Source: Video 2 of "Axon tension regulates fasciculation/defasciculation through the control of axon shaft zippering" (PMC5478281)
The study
The authors grow explants of embryonic (E13.5) mouse olfactory epithelium on a flat surface coated with poly-L-lysine and laminin. Olfactory sensory axons grow out as a network, and the authors film how axon shafts interact with each other behind the growth cones. They also measure and perturb the forces involved. Where two axons or small bundles run stuck together along a segment, the point where they meet is called a vertex.

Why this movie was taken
It is one of the micromanipulation experiments, in which a glass micropipette is used to drag an axon or bundle directly, so the force applied is not known. The chosen segment, where two bundles adhere, is bounded by a vertex at each end. Transmitted-light image, single panel, no fluorescent marker; no drug is mentioned for this movie. The printed clock runs from 00:00 to 10:45, most likely minutes:seconds (the unit is not stated). Scale bar 10 µm.

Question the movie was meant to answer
How do the two bundles, their shared segment and its two vertices respond, if at all, when the pipette pulls on them?

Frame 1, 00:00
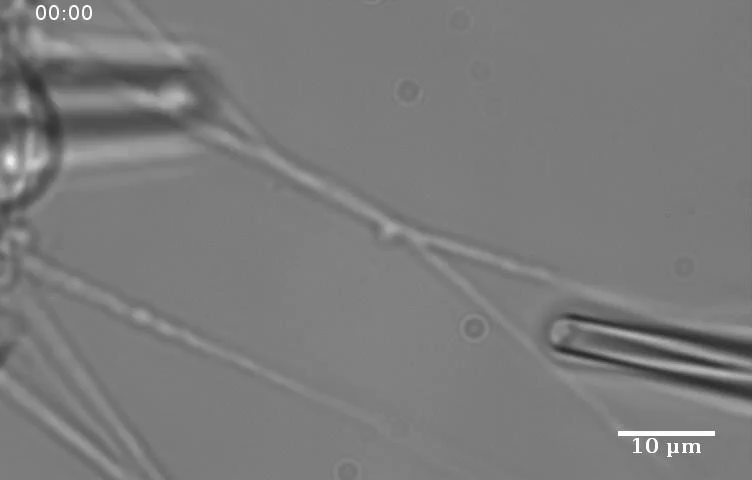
Two bundles of olfactory sensory axons have zippered together along a shared segment about 17 µm long, and fork apart at a vertex at each end. Each shaft probably contains one or a few axons; transmitted light cannot count them. Axons are contractile cables: in other neurons, actomyosin and the microtubule-based cytoskeleton keep them under tension. Adhesion molecules on the facing membranes favour contact, so zippering lowers surface energy, while tension in the diverging arms tends to peel the bundles apart. A vertex should rest where these balance, with its angle reflecting the ratio of adhesion to tension. Friction or entanglement between shafts could also hold it in place.

For now the segment looks intact and the arms nearest it run nearly straight, consistent with taut shafts, though straightness alone does not measure tension. Both forks are narrow, as expected if adhesion is weak relative to tension. A small swelling beside the distal vertex, perhaps a varicosity, may serve as a landmark. The pipette tip sits between the two arms diverging from that vertex, close to the thinner one, with no obvious kink there. A second, defocused rod, probably another pipette, overlaps the arms at the opposite vertex, so some load there cannot be excluded. Pulling will test whether the vertices slide, unzip or stay locked.

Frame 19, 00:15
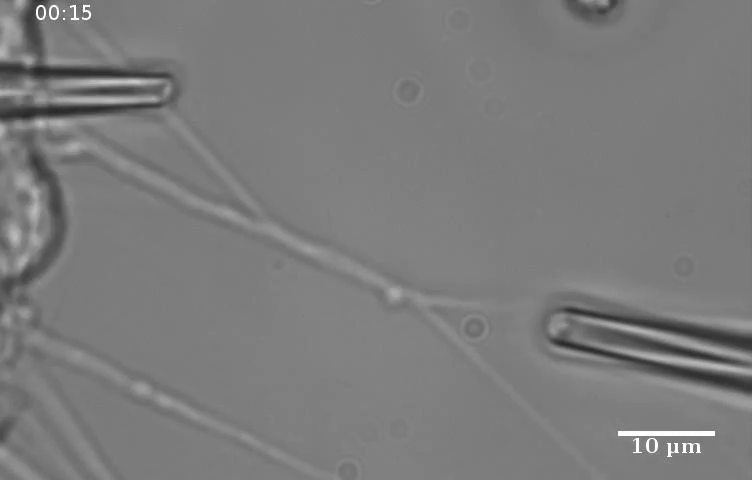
The distal fork is now under load, but the zippered segment has not yet given way. For about 13 seconds the shafts held still while the proximal pipette came into focus and drew back slightly; only the swelling crept, about 0.9 µm toward the explant. The arms beside that pipette barely moved, so it was probably carrying little load before then. Between 00:13 and 00:15 the whole culture shifted about 7.5 µm past the stationary pipettes, and the distal tip caught the thicker arm. That arm now bends toward the tip and fades out of focus, opening the fork from roughly 27° to 40°.

Relative to neighbouring axons, the distal vertex moved only about 1 µm. The segment tilted slightly but kept its length, near 18 µm, so the shafts swing like flexible cables. A wider angle and probably higher tension favour peeling. With only about two seconds elapsed, friction or slow bond turnover may be delaying unzipping, or adhesion may still be holding. The proximal pipette now overlaps an arm, so contact there is possible.

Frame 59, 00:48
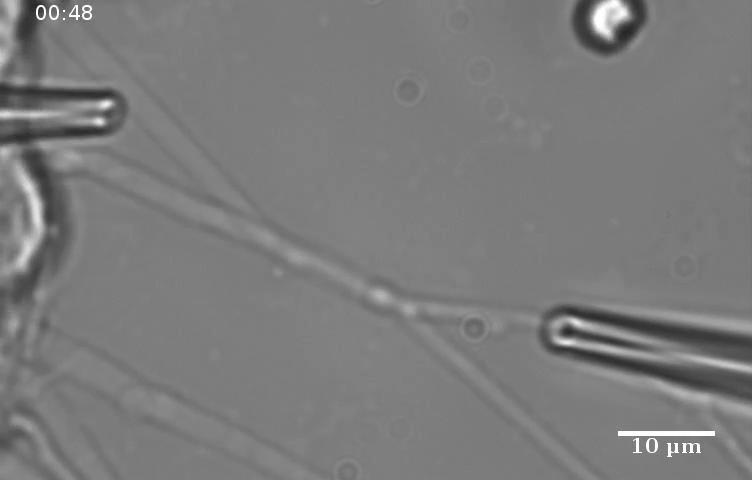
The zippered segment is holding under about half a minute of sustained load, so peeling is either slow here or not favoured at this pull. The fork stays open at roughly 37–40°, and the shared segment remains about 16–18 µm long, allowing for blur at its proximal vertex. The distal vertex and its swelling lie about 1–1.5 µm closer to the explant. Most of that shift came between 00:20 and 00:27, as the proximal pipette withdrew about 5 µm. This could be slight relaxation of the shafts, but it is too small to establish unzipping.

The proximal arm did not follow that pipette and still runs straight, so any contact was probably weak. With focus now nearer the pipettes, the pulled arm can be traced to the distal tip while neighbouring axons blur, so it has been lifted off the substrate. The distal vertex also stays fairly crisp and may be raised too. Adhesion or friction could explain the hold; further pulling would help separate them.

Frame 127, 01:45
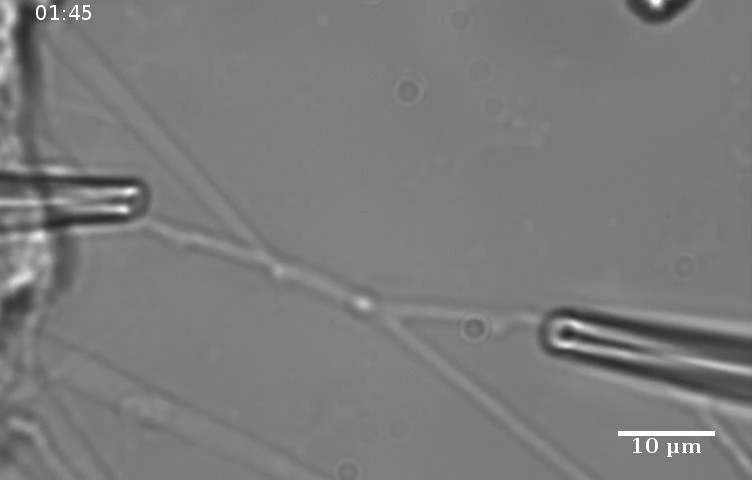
The proximal pipette now holds the thicker arm at the other fork, and that arm is slightly slack instead of tight. By 00:57 the pipette had swept about 9 µm sideways, displacing the arm and nearby explant cells. It then swung back about 5 µm by 01:02 and returned, and the arm, segment and swelling followed it both ways, so they deform largely elastically. Ending about 2 µm nearer the fork, it stopped. The held arm then changed from a nearly smooth line to a slightly wavy one, with bends only about 0.2 µm high, whereas the untouched arm stayed straight and presumably taut.

The segment swung about 2–3 µm sideways. The proximal fork opened from roughly 24° to 32°, while the distal fork stayed near 36°. The segment now measures about 12–14 µm, so some peeling at the proximal vertex is likely, although blur there earlier makes the amount uncertain. The swelling moved about 2 µm toward the explant, partly by 00:57, then crept.

Wider forks favour unzipping, but lost tension favours zippering, so these effects may partly cancel. The small bends persist for tens of seconds; slackened Drosophila motor axons also straighten slowly, within about five minutes [PMC5660205].

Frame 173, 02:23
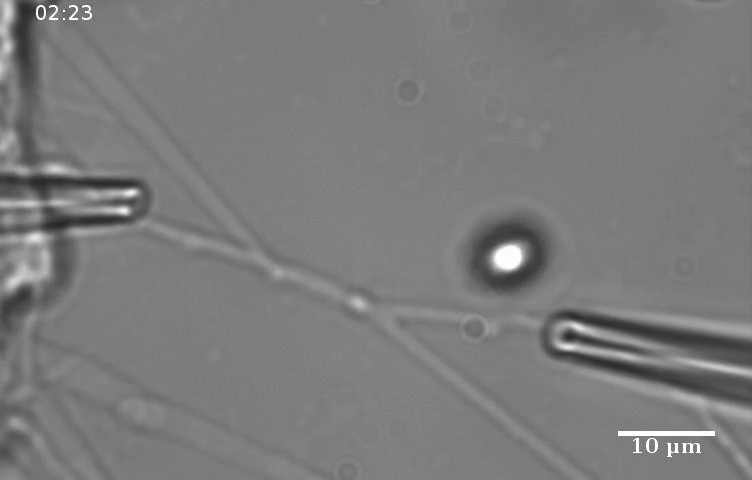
The proximal arm may be retightening, but only partly, although neither pipette moved appreciably. Between 01:45 and 02:23 the sharpest bend near the pipette flattened from about 0.2 to 0.1 µm, yet the shaft's overall departure from a straight line, about 0.1 µm, hardly changed. The held distal arm also looks a little straighter near its tip. Actomyosin contraction along the axons could shorten the shaft and take up the excess length. Passive elastic recovery, slippage at the pipette, a pull from the other arms, or a small bump shifting along the shaft could also change its outline, and shape alone cannot show how much tension has returned.

The swelling crept only about 0.5 µm farther toward the explant, and the untouched distal arm shifted slightly the same way, as expected if the proximal side is reeling in slack. Both forks are still open at about the same angles, and the segment remains about 12–14 µm long, so no zippering or unzipping is resolved. Adhesion and tension may be near balance, or friction may be holding the vertices.

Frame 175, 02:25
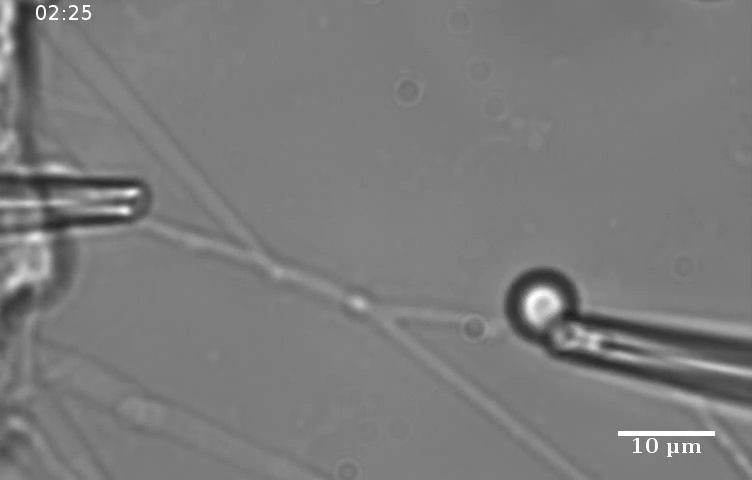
The axon network did not respond over these two seconds. Both forks keep their angles, the segment stays about 12–13 µm long and the swelling remains in place, so adhesion, tension and any friction are still holding the vertices.

What changed is outside the axons. A free refractile sphere about 7 µm across, probably a detached or dying cell, though a bead or droplet is possible, moved roughly 6 µm and came to rest against the distal pipette tip. Weak suction could have drawn it there, and suction might also help hold the arm, but drift in the medium or adhesion to the glass would explain it too.

The sphere now hides the last few micrometres of the held arm, so its attachment cannot be seen directly. Because the visible part has neither recoiled nor buckled, the arm is probably still held, and the sphere has added no load large enough to shift the distal vertex.

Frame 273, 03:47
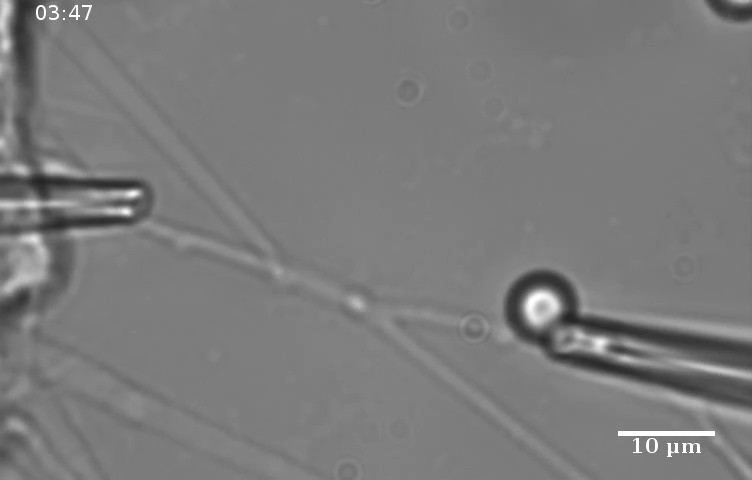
The segment has begun to unzip slowly from its proximal vertex although both pipettes have been stationary for about 80 seconds. From about 02:33 that vertex crept roughly 2 µm toward the distal fork, and the untouched proximal arm swept about 1 µm sideways with it, leaving a segment of about 11–12 µm. The swelling moves less than 0.5 µm and the distal fork stays where it was, so this is peeling at one end and not a shift of the whole network. The forks stay wide, so the angle hardly changes as the vertex moves.

The held proximal arm is now nearly straight apart from small bumps, and one of these appears to have crept roughly 1 µm toward the pipette. It could be a varicosity carried along as the shaft shortens, or a last remnant of slack changing shape.

Contraction has probably recovered enough tension for the pull of the proximal arms to exceed adhesion slightly. The slow pace suggests that friction between the shafts or slow bond breakage holds the vertex back, but it argues against firm pinning there.

The sphere has stayed on the distal tip, which favours adhesion or suction over passing contact, and the held distal arm still shows no recoil.

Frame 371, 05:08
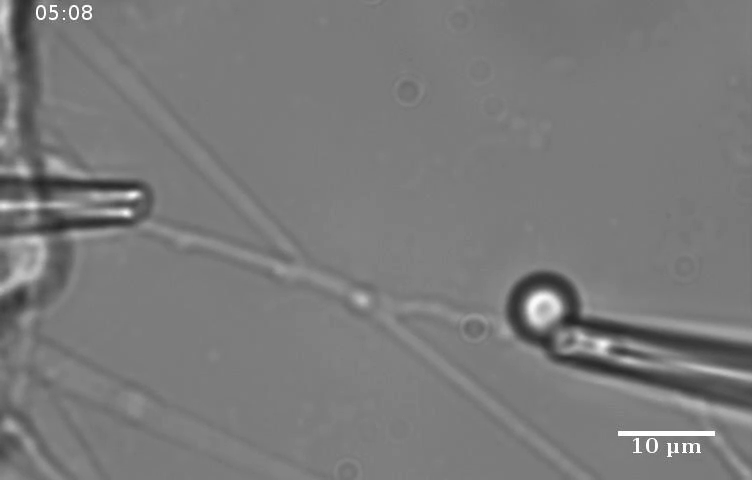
The proximal vertex is now sliding faster, so unzipping is progressing with no new movement of either pipette. After creeping until about 04:20, the vertex sped up and moved about 2.5 µm further toward the distal fork by 05:08, shortening the segment to roughly 9–10 µm. The untouched proximal arm swept sideways with it, while the bump on the held arm nearer the pipette stayed put, as did a speck on the substrate that the arm now overlies at the old junction. This favours real peeling over the whole network shifting, and permanent entanglement at this vertex is unlikely.

Recovered tension in the proximal arms probably outweighs adhesion, with friction or bond turnover slowing the slide. Peeling also lets the untouched arm straighten its path and shorten.

Meanwhile the held distal arm has become wavy and the swelling has moved about 0.5 µm toward its pipette, so that arm has slackened. Redistributed tension or slight slippage at the hidden attachment could explain this. The distal vertex shows no clear zippering.

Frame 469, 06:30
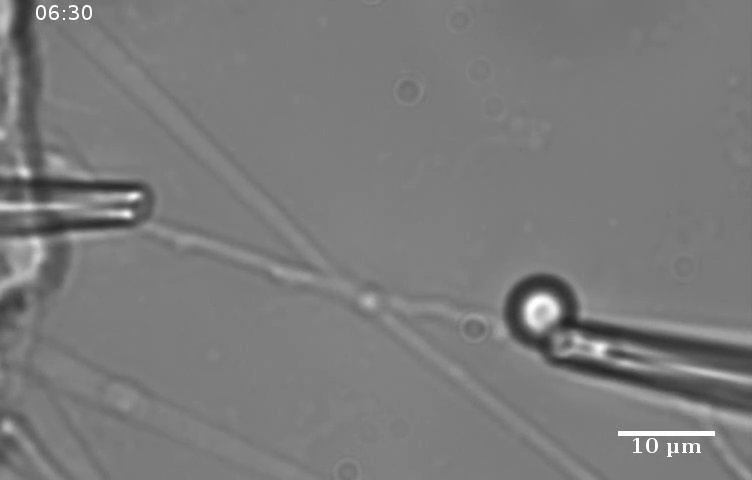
Unzipping continues from the proximal vertex, and roughly half of the contact present at 05:08 has now been lost. With both pipettes essentially still, that vertex slid fairly steadily another 3–4 µm toward the distal fork, at about 2.5–3 µm per minute, leaving about 5 µm of shared segment. The bump on the held proximal arm near its pipette stayed put while the untouched proximal arm swept past, so this is separation rather than drift of the whole network. The pace lies in the 1–3 µm per minute range reported for zippering induced by micromanipulation in such explants [PMC4699001].

As it detaches, the untouched proximal arm comes almost into line with the straight distal arm, about 44° against 38°, while the other distal arm is wavy. Tension is therefore probably carried across the remaining contact from one straight arm to the other, and drives the peeling by shortening that path at the cost of adhesion. Which proximal arm continues into which distal arm cannot be read from this alignment. The proximal fork stays near 27–29°, so a widening angle is not needed to sustain the slide. The slow, even pace suggests frictional or bond-breaking drag.

The swelling moved a further 0.5–1 µm toward the distal pipette, and that held arm remains wavy, so it is probably still under low tension. The distal vertex has shifted little.

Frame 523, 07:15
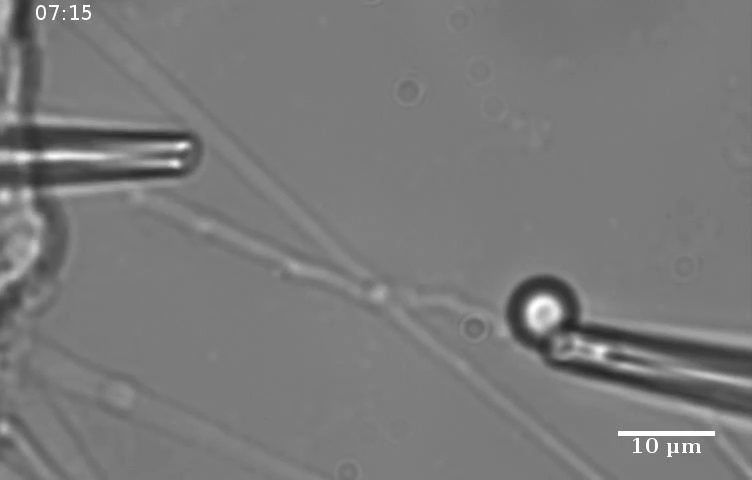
Unzipping is now close to completion, and in the last seconds the proximal pipette has disturbed the arm it held. Until about 07:07 neither pipette moved appreciably and the swelling stayed put, yet the proximal vertex kept creeping toward it. Roughly 2–3 µm of contact probably remains, though the junction is too compact to measure well. Tension along the two untouched arms, now almost in line through the junction, still seems to outweigh adhesion.

Between 07:07 and 07:15 the proximal pipette moved about 7 µm, partly sideways and partly toward the fork. The held arm followed incompletely: its nearest bump moved about 3 µm, the swelling only about 1 µm. The arm now disappears under the pipette shaft, well behind the tip, so it is either draped there or released. Its kinks near the junction suggest renewed slack, without obvious recoil.

Less tension in that arm should favour re-zippering, and the untouched proximal arm now lies at a slightly smaller angle to it, but no contact has visibly been regained yet.

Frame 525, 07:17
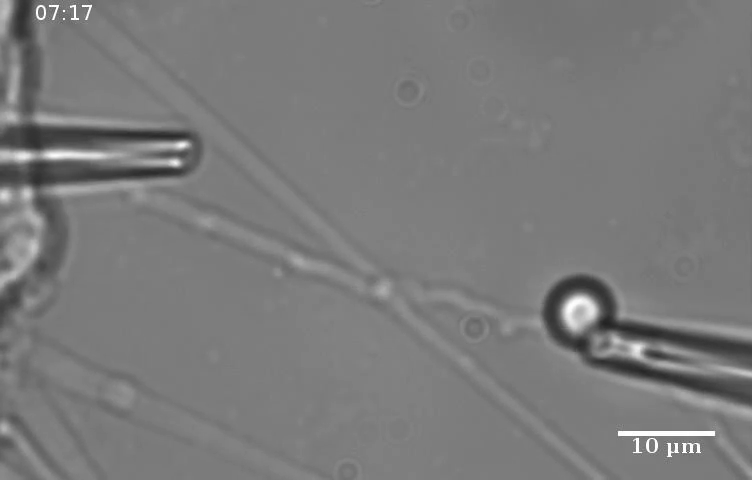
The held distal arm is being pulled again, but only a small part of that movement reaches the junction. In about two seconds the distal pipette withdraws roughly 4 µm, while the swelling follows by only about 0.5 µm and the bumps on the held proximal arm by about 0.5–1 µm. That shared motion shows the distal arm is still mechanically connected to the junction, and the sphere travels rigidly with the tip, so it is firmly stuck or held by suction.

The arm's nearer waves persist, so it has not simply been pulled straight. Most of the added length appears beside the tip, where a faint stretch of shaft now emerges between a small bump and the sphere. Slack hidden behind the sphere, local stretching or slippage at the attachment could each supply it.

The two untouched arms shift slightly with the junction. The remaining contact, about 2–3 µm, shows no clear zippering or unzipping, so any vertex response has yet to develop.

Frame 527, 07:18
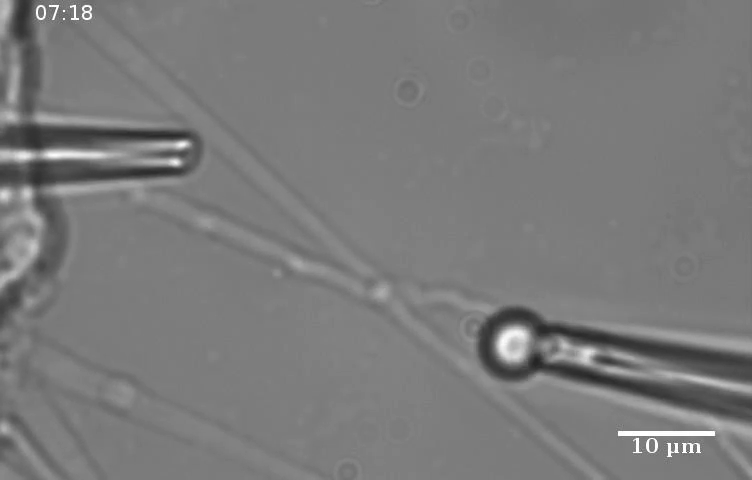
The junction barely responds as the distal pipette reverses and relieves the stretch it had just imposed. In about a second the tip and its sphere advance roughly 7 µm toward the fork, yet the swelling shifts only about 0.2 µm and the bumps on the held proximal arm stay in place. A slender axon shaft transmits pull but buckles under push, so the approach should mostly create slack rather than shove the junction. The lack of clear recoil suggests the preceding pull had stored little tension near the fork.

The nearer waves of the held distal arm persist, but the sphere now covers its outer part. Extra slack may be folded there, or the arm may have slipped or come free; the attachment cannot be checked.

The two untouched arms stay almost straight and in line, although the sphere now lies close beside the distal one. The small remaining contact shows no resolved change. Slack should favour re-zippering, but a second is too short to test this, given that earlier vertex sliding took minutes.

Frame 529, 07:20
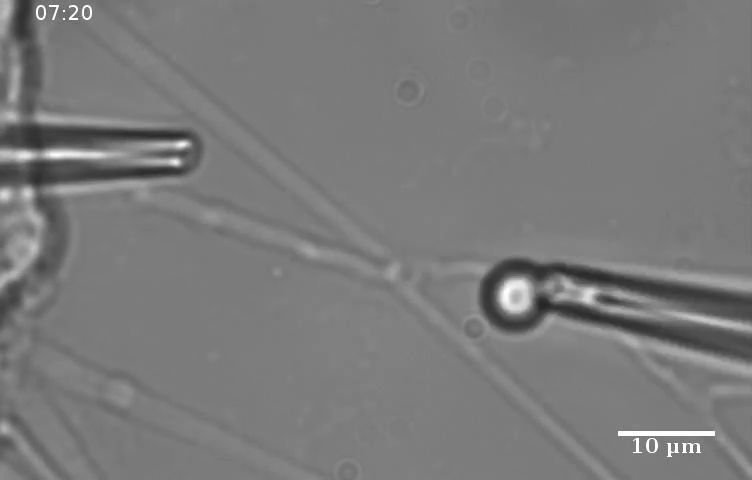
The remaining junction is carrying load: the distal pipette moves about 5 µm sideways, away from the untouched distal arm, and drags all four arms with it while neighbouring axons stay still. The swelling follows by about 2.2 µm, the nearest bump on the held proximal arm by about 1.6 µm and the farther bump by under 1 µm, so this arm swings about its proximal end with little stretch. The held distal arm moves with the tip and loses much of its waviness, which points to it still being attached.

The two untouched arms are drawn sideways and now meet at a slight bend at the junction. The small remaining contact therefore resists separation, probably through adhesion, though crossing shafts could also hook each other. The distal fork reopens from roughly 27° to 40°, favouring peeling, and the bent arms should pull back. No vertex sliding is resolved, as expected within two seconds.

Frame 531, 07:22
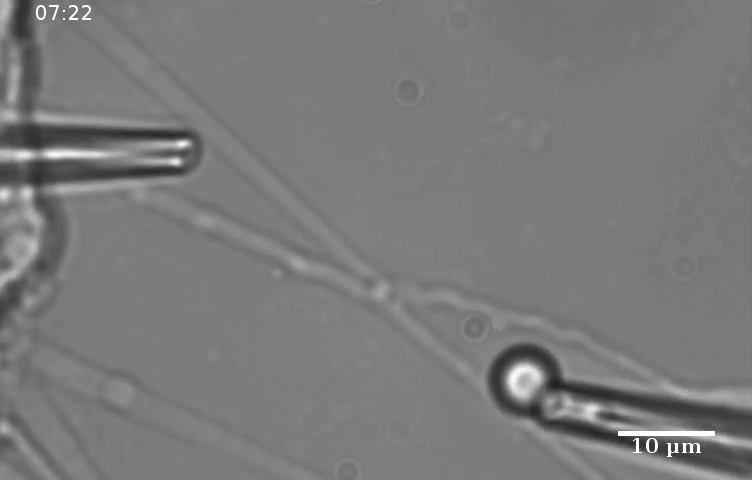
The held distal arm has come off the pipette tip, and the junction has sprung back. The tip and its sphere swing about 9 µm toward the untouched distal arm, but the released arm stays behind, unbroken and visible well past the tip to where it meets the shaft. It crossed the pipette earlier, so it was probably stuck to or draped over the glass rather than held at its end, and came free within these two seconds.

The swelling returns about 2.3 µm, the nearer bump about 2 µm and the farther one under 1 µm, almost exactly undoing the last displacement. The two untouched arms come back into line through the junction, so tension along them probably drove this fast, largely elastic return. The released arm is wavy, hence slack: stretching or slippage during pulling could have supplied the extra length, and contraction has had no time to absorb it.

The distal fork narrows to roughly 28–30°, favouring re-zippering, though none is resolved yet. The sphere now overlaps the untouched distal arm without visibly bending it.

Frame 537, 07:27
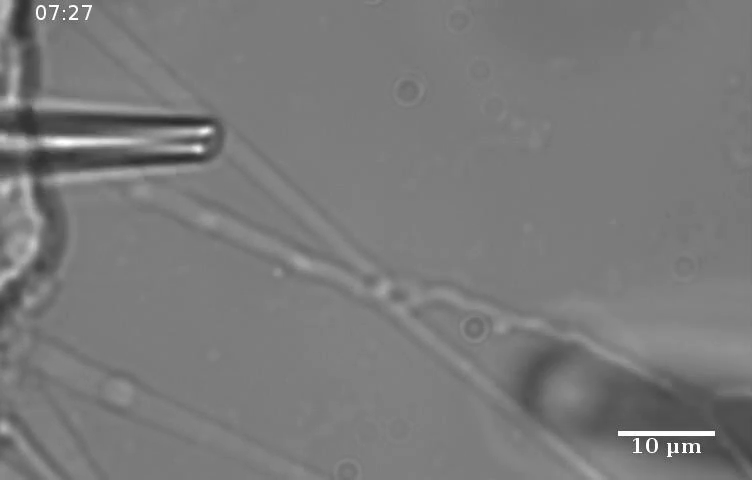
Both bundles now appear free of their pipettes, and the junction barely responds, so little of the load imposed by the pipettes remains. The distal pipette, with its sphere still attached, blurs out of focus between 07:23 and 07:27, probably lifted off the dish. The released arm neither rises nor shifts with it, which supports the detachment noted at 07:22. It can be followed across the blurred glass, and a faint line beyond is probably its continuation, so the shaft seems intact.

By 07:27 the proximal pipette has moved about 3 µm, but the bumps on the arm lying beneath it stay put, so it too is no longer firmly held. The tip now overlaps the untouched proximal arm without visibly bending it.

The swelling moves no more than about 0.3 µm, and the 2–3 µm contact looks unchanged; sharper focus explains the clearer junction. The distal arm keeps its waves, so contraction has not yet absorbed its slack. With the arms free, renewed tightening and any re-zippering can come from the axons themselves.

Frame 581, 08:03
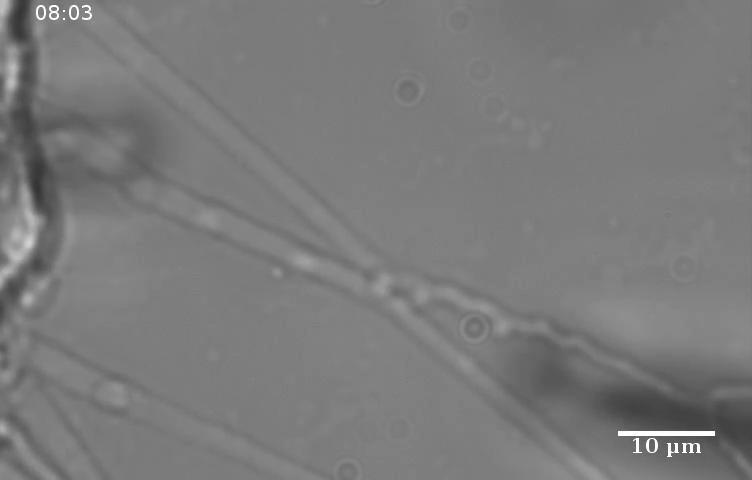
The axons are now free of external load, and the released proximal arm is beginning to settle under its own tension, although the junction has hardly responded. Between 07:27 and 07:33 the proximal pipette lifts out of focus and withdraws about 8 µm, while the arm's bumps stay put; its shaft can now be followed beneath the blurred glass toward the explant, confirming release. The distal pipette rises further by 07:40, again without moving its former arm.

The released proximal arm loses its kinks and runs nearly straight by 08:03, probably through elastic recovery plus contraction. The distal arm is slower: its broad arch beside the junction flattens somewhat, but finer ripples persist, so slack remains. A slight focus change limits finer comparison.

The swelling moves no more than about 0.5 µm, and neither vertex clearly slides. Zippering is therefore not immediate even with a slack arm; friction, slow bond formation or tension in the two straight untouched arms could be holding it back.

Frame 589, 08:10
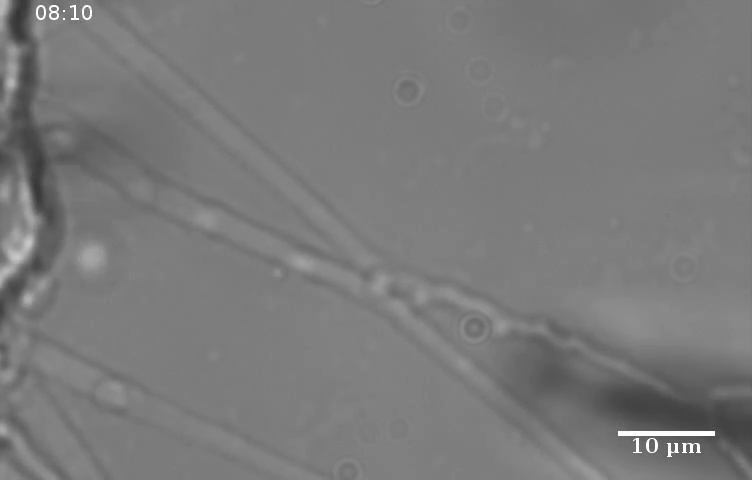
The axon network shows no clear response in these seven seconds, although the proximal pipette briefly returns. By 08:07 it is in sharp focus over the explant end of the released arm, its tip close beside the untouched proximal bundle. By 08:10 it has drawn back, leaving only a blur at the explant edge. Neither bundle bends or follows it, so it regained no effective grip and applied no resolvable load.

With the glass mostly gone, the released proximal arm can be followed almost to the explant as a continuous, nearly straight shaft, so the handling did not sever it. Its bumps lie at most about 0.3 µm nearer the explant, too little to establish contraction.

The distal arm keeps its ripples, so slack persists there almost 50 seconds after release. The 2–3 µm contact and both forks look unchanged, so any re-zippering is slower than this interval can show. A defocused particle now beside the explant is probably floating debris and touches neither bundle.

